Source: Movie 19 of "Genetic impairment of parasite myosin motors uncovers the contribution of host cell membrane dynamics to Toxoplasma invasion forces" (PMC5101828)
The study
The authors film tachyzoites of the parasite Toxoplasma gondii meeting non-phagocytic mammalian cells. They compare parasites that have the motor protein myosin A with parasites genetically lacking it, while following the host cell plasma membrane and cortical actin.

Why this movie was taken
It is one of a series of live recordings of myosin A-deficient (ΔMyoA) tachyzoites in contact with host cells. The host is a human U2OS osteosarcoma cell transiently expressing PDGFRTM-GFP (the PDGF receptor trans-membrane domain fused to GFP), a plasma membrane reporter. The parasite carries no stated fluorescent label. Left panel: apparently the GFP channel alone, in grey; right panel: GFP in green over the transmitted-light (DIC) image. Spinning-disk microscope. The printed clock, apparently min:s, runs from 00:00.000 to 18:14.286 over 497 frames, about 2.2 s apart on average. A short pulse of medium flow is applied to the chamber in this recording; its exact time is not given. Scale bar 5 µm.

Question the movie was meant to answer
How do the host cell plasma membrane and the ΔMyoA tachyzoite behave at their contact site over time, and what becomes of the parasite?

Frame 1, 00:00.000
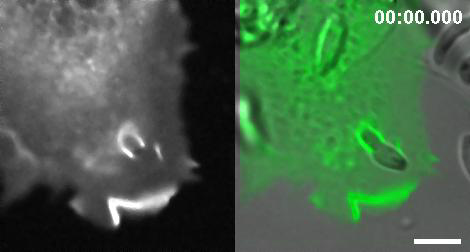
A *Toxoplasma* tachyzoite normally enters a non-phagocytic cell by its own force. Its apical end secretes RON proteins into the host membrane, where they bind parasite AMA1 to form a ring-shaped junction. Myosin A, anchored under the parasite membrane, pulls on actin filaments linked to surface adhesins and drives the body through that ring, while host membrane folds inward as the nascent vacuole. Without MyoA, entry in other work is rarer and slower, so this recording asks whether the host membrane helps, stalls or expels the parasite.

Here the ΔMyoA tachyzoite is already caught partway in. PDGFRTM-GFP, reporting host plasma membrane, lines a U-shaped pocket around the inner half of the parasite, presumably its apical half, while the rear half has no continuous host membrane around it. The body narrows where the pocket ends, which fits a junction squeezing it, although the junction itself is unlabelled. A short, separate membrane strip beside the exposed half is probably a fold or small protrusion of the host surface. The host is also active at its margin, where an intense band suggests a ruffle of folded, overlapping membrane. One frame cannot show whether the parasite is advancing, stalled or being pushed out.

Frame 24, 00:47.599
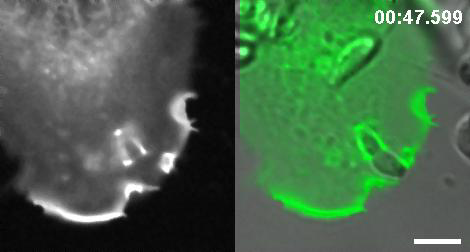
The host membrane is remodelling quickly around a parasite that barely advances. The tachyzoite stays lodged at the same depth: its waist persists, and the closed end of the pocket hardly moves. One lip of the pocket first lengthens along the body, then curls outward within about 25 s, and by 39 s is reduced to a short bright patch. This suggests a pliable host fold that did not stay wrapped around the body, with no sign of steady inward traction, although a small focus shift could contribute to the fading. The separate strip also dwindles and disappears, supporting a transient fold.

At the host margin, PDGFRTM-GFP-rich folds fuse, shift and flatten into a smooth edge, leaving membrane patches flanking the parasite's rear. Actin-driven ruffling probably powers this, but whether the parasite triggers it is unclear, since the margin was already ruffled. Another tachyzoite over the host rocks back and forth without a distinct membrane pocket, consistent with surface attachment alone.

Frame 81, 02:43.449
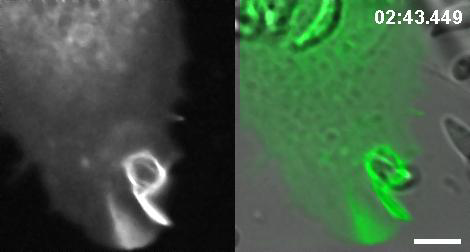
The host membrane now rises over the stalled tachyzoite, changing from a passive pocket into active wrapping. For the first minute the parasite stays at about the same depth, its inner half in the U-shaped pocket, while ruffles break up and re-form along the nearby margin. By 02:05 folds meet the pocket's lips. By 02:23 PDGFRTM-GFP-rich sheets run along both sides of the body, and by 02:43 they form a nearly closed loop, with a fainter inner contour and a long fold trailing off it.

The inner contour may be the original pocket and the outer one a ruffle folded around it, resembling macropinocytic engulfment, probably powered by host actin. The rounder outline also suggests the parasite has tilted, and part of its body still seems to protrude, so sealing is not established. Ruffling has faded along the flanks while a lobe extends beyond the parasite. This local concentration suggests, but does not prove, a host response to it.

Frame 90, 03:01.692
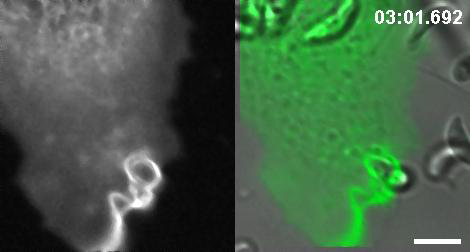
The host gathers its ruffles into a collar beside the trapped tachyzoite, and the wrapping holds instead of collapsing as the earlier lip did. The PDGFRTM-GFP loop stays closed around the body throughout. The long fold trailing from it shortens and doubles back within about 10 s, meets the neighbouring marginal lobe by about 02:55, and compacts into a crumpled knot against the loop. The lobe itself narrows into a bent ridge joined to that knot. Folding actin-supported sheets would explain this rapid gathering, though whether membranes fuse or merely overlap cannot be resolved.

The parasite shows no clear advance. Its refractile end still projects beyond the loop into the medium, so the closed contour is probably a cross-section through a membrane sleeve, not a sealed vacuole. The double contour remains visible on the inner side, still compatible with pocket plus outer fold. The host body brightens abruptly at the end, suggesting a focus change, so the dimmer folds need not mean membrane loss.

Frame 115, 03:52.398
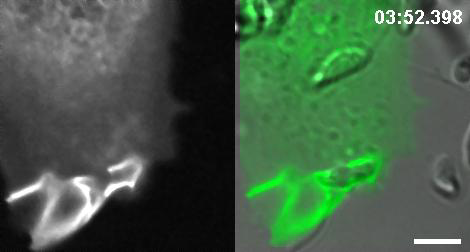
The wrapping has not completed. The tachyzoite now lies down along the host edge, in a pocket still open at one end. By 03:17 the host smooths the crumpled knot into its margin. The outer contour then merges or withdraws, leaving a single PDGFRTM-GFP-lined oval by 03:28. As the projecting half swings toward the ruffles, the oval opens into a U around roughly the inner half of the parasite. This supports the earlier reading of the loop as a cross-section through an unsealed sleeve, although true lip retraction could also contribute. The parasite shows no clear gain in depth.

The host edge changes faster: a broad sheet at the neighbouring lamella brightens by 03:28 and, within about 8 s, appears folded back into ridges enclosing a macropinocytic-like cup. By 03:52 the cup has widened and its folds abut the parasite's exposed half. Host actin probably drives this folding. Whether it turned the parasite, or parasite twisting or medium flow did, remains unclear.

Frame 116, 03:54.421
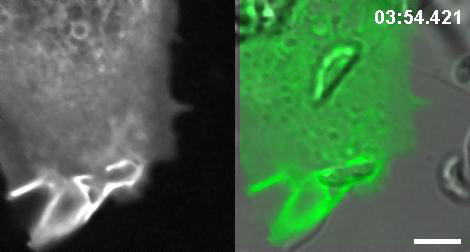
The host holds the tachyzoite in the same half-open pocket over these two seconds, with no sign of further wrapping or deeper entry. PDGFRTM-GFP still lines a U around the inner part of the body, both lips end about where they did, and the neighbouring cup keeps its ridges beside the exposed half. A thin second contour now separates at the pocket's closed end, probably an overlapping host fold. A faint skirt of membrane also appears beside the pocket. However, vesicle-like rings and surface texture sharpen across the host at the same moment, so a focus shift probably reveals these features rather than new membrane growth.

The tachyzoite lying over the host pivots noticeably, and a free one beyond the margin also changes posture. Both turn roughly in place, much as they did in the seconds before, and nothing is displaced together, so these frames give no sign of the medium pulse. The trapped parasite barely moves, consistent with firm anchorage at the pocket.

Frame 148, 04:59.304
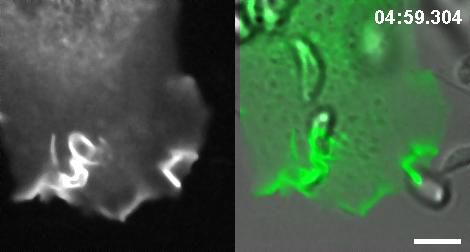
The host spreads a thin lamella past the trapped tachyzoite, leaving it on top of the cell a few micrometres behind the new edge, but still not internalised. From about 04:16, the dim sheet advances with PDGFRTM-GFP-rich ruffles at its rim, probably driven by actin polymerisation. Meanwhile the neighbouring cup shrinks into tight folds against the pocket by 04:37, then crumples into an S-shaped ridge. Whether it sealed a macropinosome cannot be seen.

The parasite swings from lying flat to a steeper pose, with its refractile end now projecting past the pocket over the host. The pocket turns with it: two parallel walls at 04:16 become a loop closed on the side where the body emerges. This supports a sleeve gripping the body, cut obliquely, with no clear gain in depth.

Another tachyzoite reaches the spreading margin by 04:49, and a fold there bends into a V against it. Ruffling began at that margin before visible contact, so the parasite need not have triggered it.

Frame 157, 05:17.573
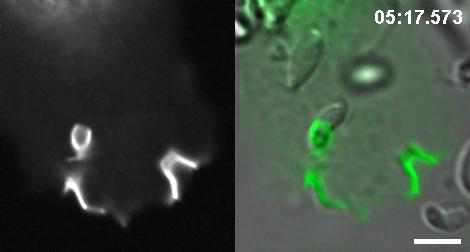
The host keeps a snug membrane sleeve around the inner half of the trapped tachyzoite while the ruffles beside it clear away. After about 05:01, the broad host sheet dims abruptly because focus moves higher, so this is not lamellar retraction. In this plane, PDGFRTM-GFP forms a compact ring around the body, separated from the marginal ridge by a gap. This supports a raised collar cut in cross-section. The uncovered half still projects over the host and looks longer by 05:17, which could be tilt, focus or slight outward slippage; there is no sign of deeper entry.

Host folds remain dynamic: the crumpled knot thins into a bent ridge along the margin, probably through actin turnover, and a short tail reappears at the ring's base.

The tachyzoite touching the far margin separates within seconds, yet the V-shaped fold there persists and lengthens. Sustained contact is therefore not needed to maintain that ruffle, and this parasite's attachment was weak, unlike that of the anchored one.

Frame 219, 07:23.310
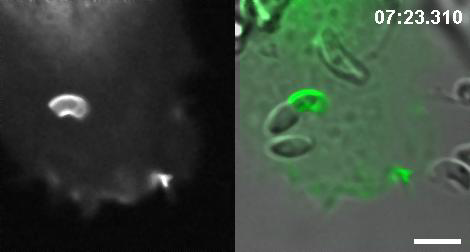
The trapped tachyzoite swings through nearly half a turn over two minutes, and its host membrane sleeve turns with it. The exposed half always pivots in the same direction, from pointing inward over the host to pointing back toward the margin, averaging a little over 1° per second. Turning is faster near 05:46-06:00 and 07:09-07:23. A drifting tachyzoite crosses the trapped one from about 05:25 to 05:50, and another touches its pocket until about 07:05, so nudges may contribute. In other work, some tachyzoites lacking MyoA still glide, mostly in circles (PMC3954763), so parasite torque is also plausible, as is host cortical drag.

The PDGFRTM-GFP pocket bends into a crescent meeting the body at a sharp waist, consistent with a tight junction gripping it. As the body lies flatter, the pocket again spans about 4 µm with about 4 µm of body outside, which weakens the earlier slippage reading. Together they exceed the roughly 5 µm neighbour, so the pocket may reach beyond the parasite's tip, or the body may be stretched. Entry has not clearly deepened.

Ruffling separates from the pocket: the ridge beside it clears and its tail is lost by 06:00. The far V-fold extends into a long ridge and collapses by 06:20. The drifting tachyzoite settles over the host and ends beside the trapped one without gaining a pocket, so contact alone is insufficient to trigger wrapping here.

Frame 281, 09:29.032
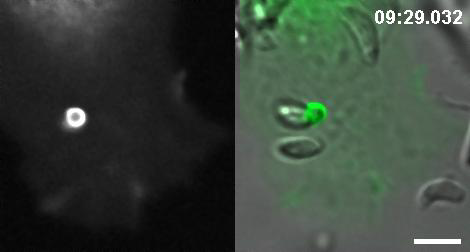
The trapped tachyzoite keeps turning on its membrane anchor, then rears up and falls over, without any sign of entry. The exposed half sweeps in the same direction as before, through about 0.4 of a turn by 09:08. It rises steeply over the pocket, standing nearly upright from about 09:17 to 09:25 with its refractile tip above the host, and by 09:29 lies pointing nearly the opposite way.

The PDGFRTM-GFP crescent shortens from about 4 to 2.7 µm by 09:06, while the body still lies flat. During the rearing it becomes a bright ring about 2 µm across. The ring is therefore best read as the sleeve seen end-on, with its lumen still present. The earlier shortening could mean that the sleeve dips out of the plane, or that host membrane squeezes or slides along the body. The exposed half stays about 4 µm long, so partial expulsion is not yet shown. Turning sustained in one direction favours residual parasite torque over a brief flow pulse.

Meanwhile the host margin raises a long ridge by 08:26 that collapses within about 20 s, and later folds fade, partly perhaps through defocus. The neighbouring tachyzoite, even in contact with the trapped one, gains no pocket, so wrapping remains local to the anchored parasite.

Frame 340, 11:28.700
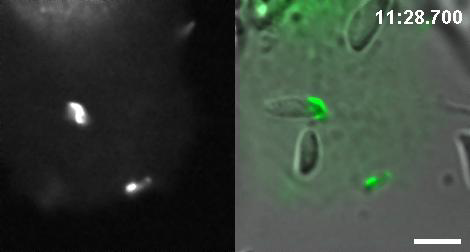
The trapped tachyzoite repeats its sweep and rearing, twisting its host membrane anchor, while slightly more of its body comes to lie outside. The exposed half sweeps through about half a turn in the first minute, still in the same direction, stands nearly end-on from about 10:58 to 11:06, then lies down in its original heading. The PDGFRTM-GFP sleeve deforms with it. The ring opens into two overlapping loops about 4 µm long by 10:09, so its earlier short outline was at least partly tilt. Its far part then fades, leaving a hook with a bright neck beside the body, and finally a compact S-shaped patch. This favours twisting of the pocket as well as tilt, probably by MyoA-independent parasite torque acting through a firm grip; host cortical contraction could contribute. Lying flat, the body now shows about 5 µm beyond the patch, against about 4 µm before, so partial expulsion gains some support, although the parasite remains attached.

The host margin raises a long blade-like ridge by 10:09 that is gone by 10:48, while another forms elsewhere and condenses by 11:28, consistent with recurring ruffling independent of the pocket. The neighbouring tachyzoite stays close to the trapped one, still without a membrane pocket of its own.

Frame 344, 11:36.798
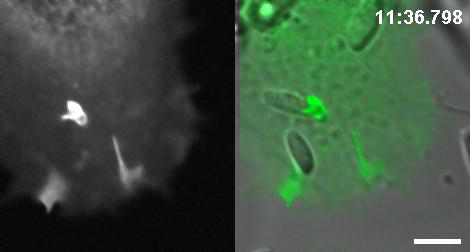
The host still grips the trapped tachyzoite, and the twisted pocket shows more of its structure, without entry or release. The exposed half still extends about 5 µm and only tilts slightly. Beside it, the PDGFRTM-GFP patch resolves into a bright fold with a short spur reaching back along the body and, by 11:36, a tiny dark-centred loop at its far end. The spur may be a pocket lip or pulled-out host membrane, and the loop a remaining lumen of the wound sleeve, supporting a deformed pocket. Focus moves lower into the host sheet, however, so these parts may have been present already.

At the margin, the condensed ridge opens into a V, one arm appearing as a thin line about 5 µm long within some 4 s. That is too fast for ordinary filopodial growth, so it is probably a fold tipping or coming into focus edge-on. A second fold sharpens at the edge, and the neighbouring tachyzoite pivots so that one end lies beside it, without acquiring a pocket.

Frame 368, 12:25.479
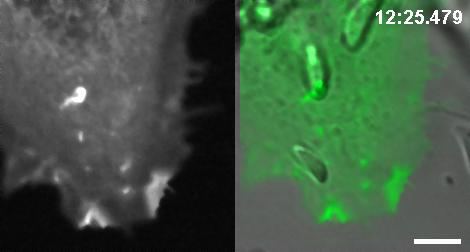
The trapped tachyzoite now looks almost entirely outside, attached to the host through a small membrane cap at one pole, and its turning has reversed. It swings about a quarter turn against the direction it kept since about 05:17, mostly within the first 16 s, then nearly holds its heading. A one-way parasite motor no longer explains the movement by itself; recoil of the twisted membrane could contribute. Close to 6 µm of body is visible by 12:25, near a tachyzoite's full length, which strengthens partial expulsion, although projection may place the cap over the body.

The PDGFRTM-GFP patch reorganises during the swing: its tiny loop narrows to a stub and fades after 12:09, while the spur becomes a single tail. The wound sleeve may have collapsed or been pinched, but the signal clips at its brightest, so a small lumen could be hidden. The cap shifts inward by nearly 2 µm with its tail trailing, consistent with the parasite pulling host membrane or cortical flow carrying both.

The marginal V collapses within 8 s. Later, a lamellar tongue advances with new ruffles, while the fold beside the neighbouring tachyzoite shrinks and that parasite still gains no pocket. New puncta could be vesicles or small folds entering focus.

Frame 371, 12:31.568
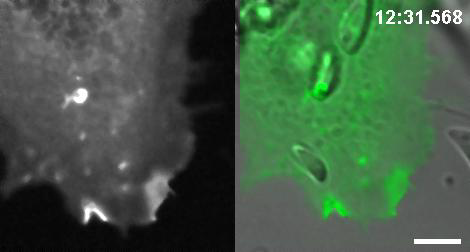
The host membrane cap stays put and acts as a pivot: the tachyzoite swings about 20-30° around its capped pole, while cap and trailing tail barely move. The inward drift has therefore paused, and the anchorage is holding. PDGFRTM-GFP rounds up from a comma to a compact knob, and its tail looks shorter and slightly forked, consistent with further winding or relaxation of the collapsed sleeve. The body looks slightly shorter, but tilt explains this better than re-entry. A tiny punctum near the body's flank could be a membrane fragment or a host vesicle.

At the margin, the host's inverted-V fold sharpens into two narrow arms, and the adjacent ruffle spreads from a strip into a broader sheet, probably through actin-driven folding. Because the whole sheet briefly brightens and then dims, focus contributes to these changes. The neighbouring tachyzoite stays still, without a pocket.

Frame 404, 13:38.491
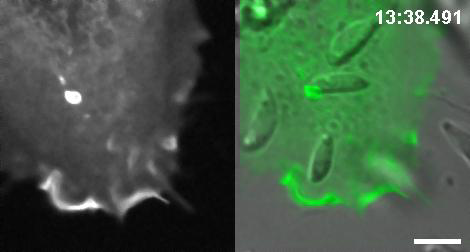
The host still tethers the almost fully external tachyzoite through a compact membrane knot, which acts as a swivel. The body holds its heading roughly until 13:04, then swings about 80° in the next half minute, while the capped pole shifts little. The swing continues the reversed sense of turning seen since 11:36, so it is more likely to unwind the membrane than to wind it further. About 6 µm of body remains visible, with no sign of re-entry. A second tachyzoite passes across the capped pole just before and as the turn begins, so a bump may have helped. That parasite then moves off in a different direction from the swing, which argues against simple flow; membrane recoil and residual parasite torque both remain plausible.

The PDGFRTM-GFP tail forks, swings round the knot, then thins into puncta, with a brief beaded strand on the opposite side by 13:28. This suggests host membrane being drawn into tethers, perhaps nearing scission, though focus could hide connections.

Host ruffling continues independently: the V collapses, the broad sheet breaks into folds, and long scalloped ridges form along the margin. Neither the passing tachyzoite nor the one beside these ridges gains a pocket.

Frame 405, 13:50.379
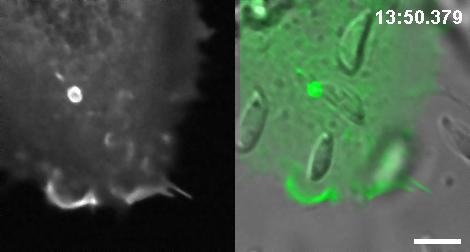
The host membrane knot at the tachyzoite's pole now appears as a round, dim-centred ring about 1.5 µm across, so a lumen remains. This weakens my earlier reading of a fully collapsed sleeve. The change follows 12 s without a frame, and the host sheet is dimmer too. The knot was bright enough to clip before, with a faint dimple already visible, so the lumen may not be new. The remnant could be a vesicle-like bleb or a small open cup seen end-on. PDGFRTM-GFP cannot show whether it has sealed. The tail persists as a short strand pointing away from the parasite, with a dim gap before the ring, so scission there is possible but unproven.

The body swings about another 35° in the same direction while the ring hardly moves. It still abuts the ring, with no re-entry or clear release. Other tachyzoites also turn, but without a common direction, so flow alone explains this poorly.

At the margin, one scalloped ridge loses its outer hook, while the other withdraws its point and bears two thin spikes, probably filopodia-like projections or fold edges.

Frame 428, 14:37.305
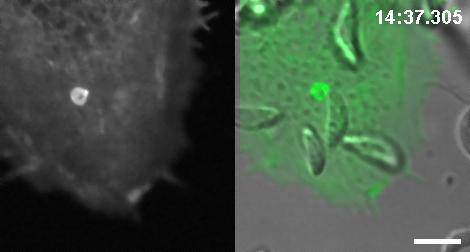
The host still holds the tachyzoite by one pole, and the membrane remnant there keeps its shape. The PDGFRTM-GFP ring stays about 1.5 µm across with a dim lumen and shifts by only about half a micrometre, which makes a stable vesicle-like bleb or small cup likelier than a sleeve in the midst of collapse. A small corner of the ring points toward the body, possibly the remaining neck. About 6 µm of parasite lies outside, with no re-entry or release. The separate tail strand never rejoins the ring and fades after 14:21, consistent with scission, although a focus shift to lower host membrane could hide it.

The body swings about 40° by 14:15, then nearly stops as its free end meets the neighbouring tachyzoite, which probably obstructs it. Another tachyzoite descends from above, bends and settles against that free end, so it cannot explain the earlier swing. Neither gains a pocket.

The host's marginal ridge flattens within 8 s, breaks into spikes and subsides by 14:37, while short, probably filopodial projections become visible on another edge.

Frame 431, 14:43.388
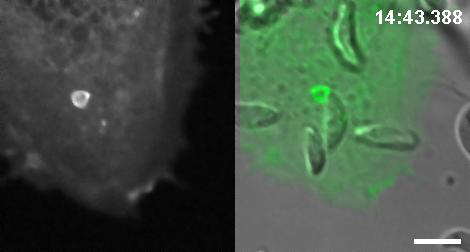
The host keeps its grip on the tachyzoite's pole through the same small membrane remnant, with no re-entry or release in these six seconds. The PDGFRTM-GFP ring dims as focus drops into the thin, adherent host sheet, then brightens as focus rises again. It therefore lies above that sheet, consistent with a raised bleb or cup, but this cannot show whether it is sealed. Its corner still points toward the parasite, so a short neck may remain.

Small puncta appear over the parasite's flank where a faint strand lay before. They may be membrane fragments or host vesicles, but the focus change prevents calling this scission.

The recently settled tachyzoite straightens, pivots and separates by about 1 µm, so its contact was weak. The trapped parasite nevertheless holds its heading, perhaps still obstructed by the other neighbour. The host's marginal fold thins modestly, while edge spikes sharpen in the lower plane, so they need not be new.

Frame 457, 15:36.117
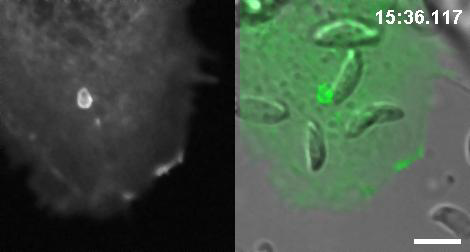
The host's membrane remnant works as a hinge that holds through a full flip of the parasite. The tachyzoite keeps its heading until about 15:01, stands end-on by 15:09, and by 15:17 lies pointing nearly the opposite way, still about 6 µm long and touching the same PDGFRTM-GFP ring. It thus clears its obstructing neighbour by rising off the host. Residual MyoA-independent torque is plausible, though another tachyzoite reached its flank just beforehand and may have nudged it. Neighbours do not flip together, which argues against simple flow.

The ring shifts less than 1 µm but changes from a cornered to an oval, then pear-like outline, suggesting that the parasite pulls on a compliant bleb or cup through a remaining connection. Sealing remains unresolved. Puncta stay in place after the body leaves, so they are host vesicles or membrane remnants, not material carried on the parasite's flank as I had allowed.

Host ruffling continues independently: one marginal fold fades, a hook appears and subsides, and a new ridge forms further along the edge.

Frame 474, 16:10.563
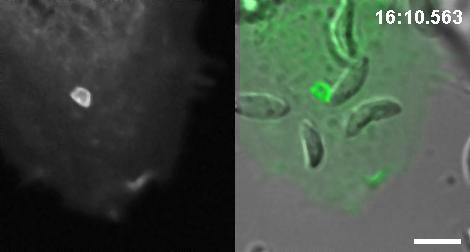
The host still holds the tachyzoite by one pole, with neither re-entry nor release. The parasite turns another 15-20°, almost entirely within the first six seconds, then keeps its heading. A neighbouring tachyzoite swings sharply beside its free end in those same seconds, so a nudge explains this turn as well as parasite torque does. That neighbour's tip then settles against the free end and may obstruct further turning.

The PDGFRTM-GFP ring keeps its dim lumen and shifts less than half a micrometre, but its pear shape becomes angular, with one thick corner against the parasite's pole. This suggests local tension through a surviving neck on a compliant bleb or cup; sealing remains unresolved.

At the host margin, a fold lengthens by 15:48, condenses, then slides inward along the edge, ending several micrometres away. The adjoining lamella probably retracts, although higher focus also dims the thin sheet and could account for the lost puncta.

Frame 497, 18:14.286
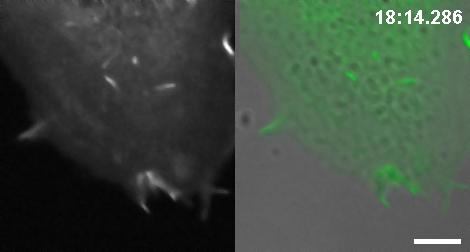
The host loses the tethered tachyzoite without being infected by it, and apparently every other parasite in view too. The parasites are last visible at 16:12, because transmitted light is then lost; the PDGFRTM-GFP ring persists to 16:18. Recording resumes 79 s later, at 17:37, without the parasites. The ring is still absent when focus returns to the host sheet at 17:43. The medium pulse probably fell in this gap and washed them off. An internalised parasite should have stayed in the host, so this supports failed entry, with the body left outside on a shear-sensitive tether. The ring may have torn away with the parasite or collapsed; the few remaining puncta cannot be identified as its remnants, because the field has also shifted.

The host, presumably the same cell, survives and keeps ruffling without parasites: a marginal Y becomes a V, extends an arm to about 5 µm by 17:58, then breaks into spikes. The late surface rods coincide with sheet brightening, so focus may reveal them.

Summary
Invasion by *Toxoplasma* depends on parasite force: MyoA normally drives the tachyzoite through a ring-shaped junction with the host membrane. Here the ΔMyoA parasite begins half-inserted, in a PDGFRTM-GFP-lined pocket with a waist that fits a junction (00:00), and never clearly advances. The host membrane does most of the visible remodelling. Ruffles, probably actin-driven, rise around the body and form a nearly closed contour (02:23-03:01), but the pocket reopens into a U (03:52). From 05:17 to 11:28 the exposed half turns in one direction, rearing upright twice (09:17-09:25 and 10:58-11:06), and the pocket turns with it. The pocket twists into an S-shaped patch (11:28). The turning then reverses, and the pocket becomes a small cap as about 6 µm of body appears outside (12:25). A ring about 1.5 µm wide with a dim lumen tethers one pole (13:50-16:18), through another upright flip near 15:08. After a 79 s gap, parasites and ring are gone (17:37-17:43), while the host keeps ruffling to 18:14.

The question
The movie answers partly. The host membrane first holds and partly wraps the ΔMyoA tachyzoite, but the pocket then twists and shrinks to a small ring while the parasite is left outside. Entry fails: 00:00 and 03:54 show the half-lined body, 11:28 and 13:50 the shrinking pocket and exposed parasite, and 18:14 a host without it. By contrast, in the study's recording of a successful ΔMyoA entry (Movie 10), the membrane oval stays around the parasite for hours. Outward displacement is well supported only after about 10:30, when the free part grows from about 4 to 5-6 µm; the earlier short pocket and the ring at 09:29 owe much to tilt. The force remains unresolved, because parasite torque, host squeezing or both could act, and the junction and actin are unlabelled. Final loss falls in the gap and was probably caused by the medium pulse. Whether the ring sealed, tore or left with the parasite is not shown.

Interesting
1. The parasite turns more than two times one way on its anchor in about six minutes, then about 260° back by 14:37. It may wind host membrane by MyoA-independent torque, which then recoils; other work finds residual, mostly circular gliding without MyoA (PMC3954763). The turning and reversal are clear, the cause is uncertain, and some fast turns follow contact with other tachyzoites. Test: fast volumetric imaging with labelled parasite pole and RON junction, comparing parasite actin or MyoC disruption with host-only actin perturbation.

2. The ring keeps a dim lumen for over two minutes, and its outline deforms while the tethered parasite moves. It could be a sealed vesicle still attached to the parasite or an open cup. I am confident it persists, not that it sealed, and signal clipping may have hidden its lumen before 13:50. Test: add a membrane-impermeant dye to the medium, then use correlative electron microscopy.

3. Wrapping occurs around the anchored parasite, while loosely attached neighbours gain no pocket. A junction may be needed to focus the host response, but ruffling also occurs elsewhere, so confidence is low. In other work, entries abort when the junction is poorly anchored to the host cortex (PMC4316648). Test: count local ruffles and host actin around many parasites, with and without AMA1-RON2 blockade.

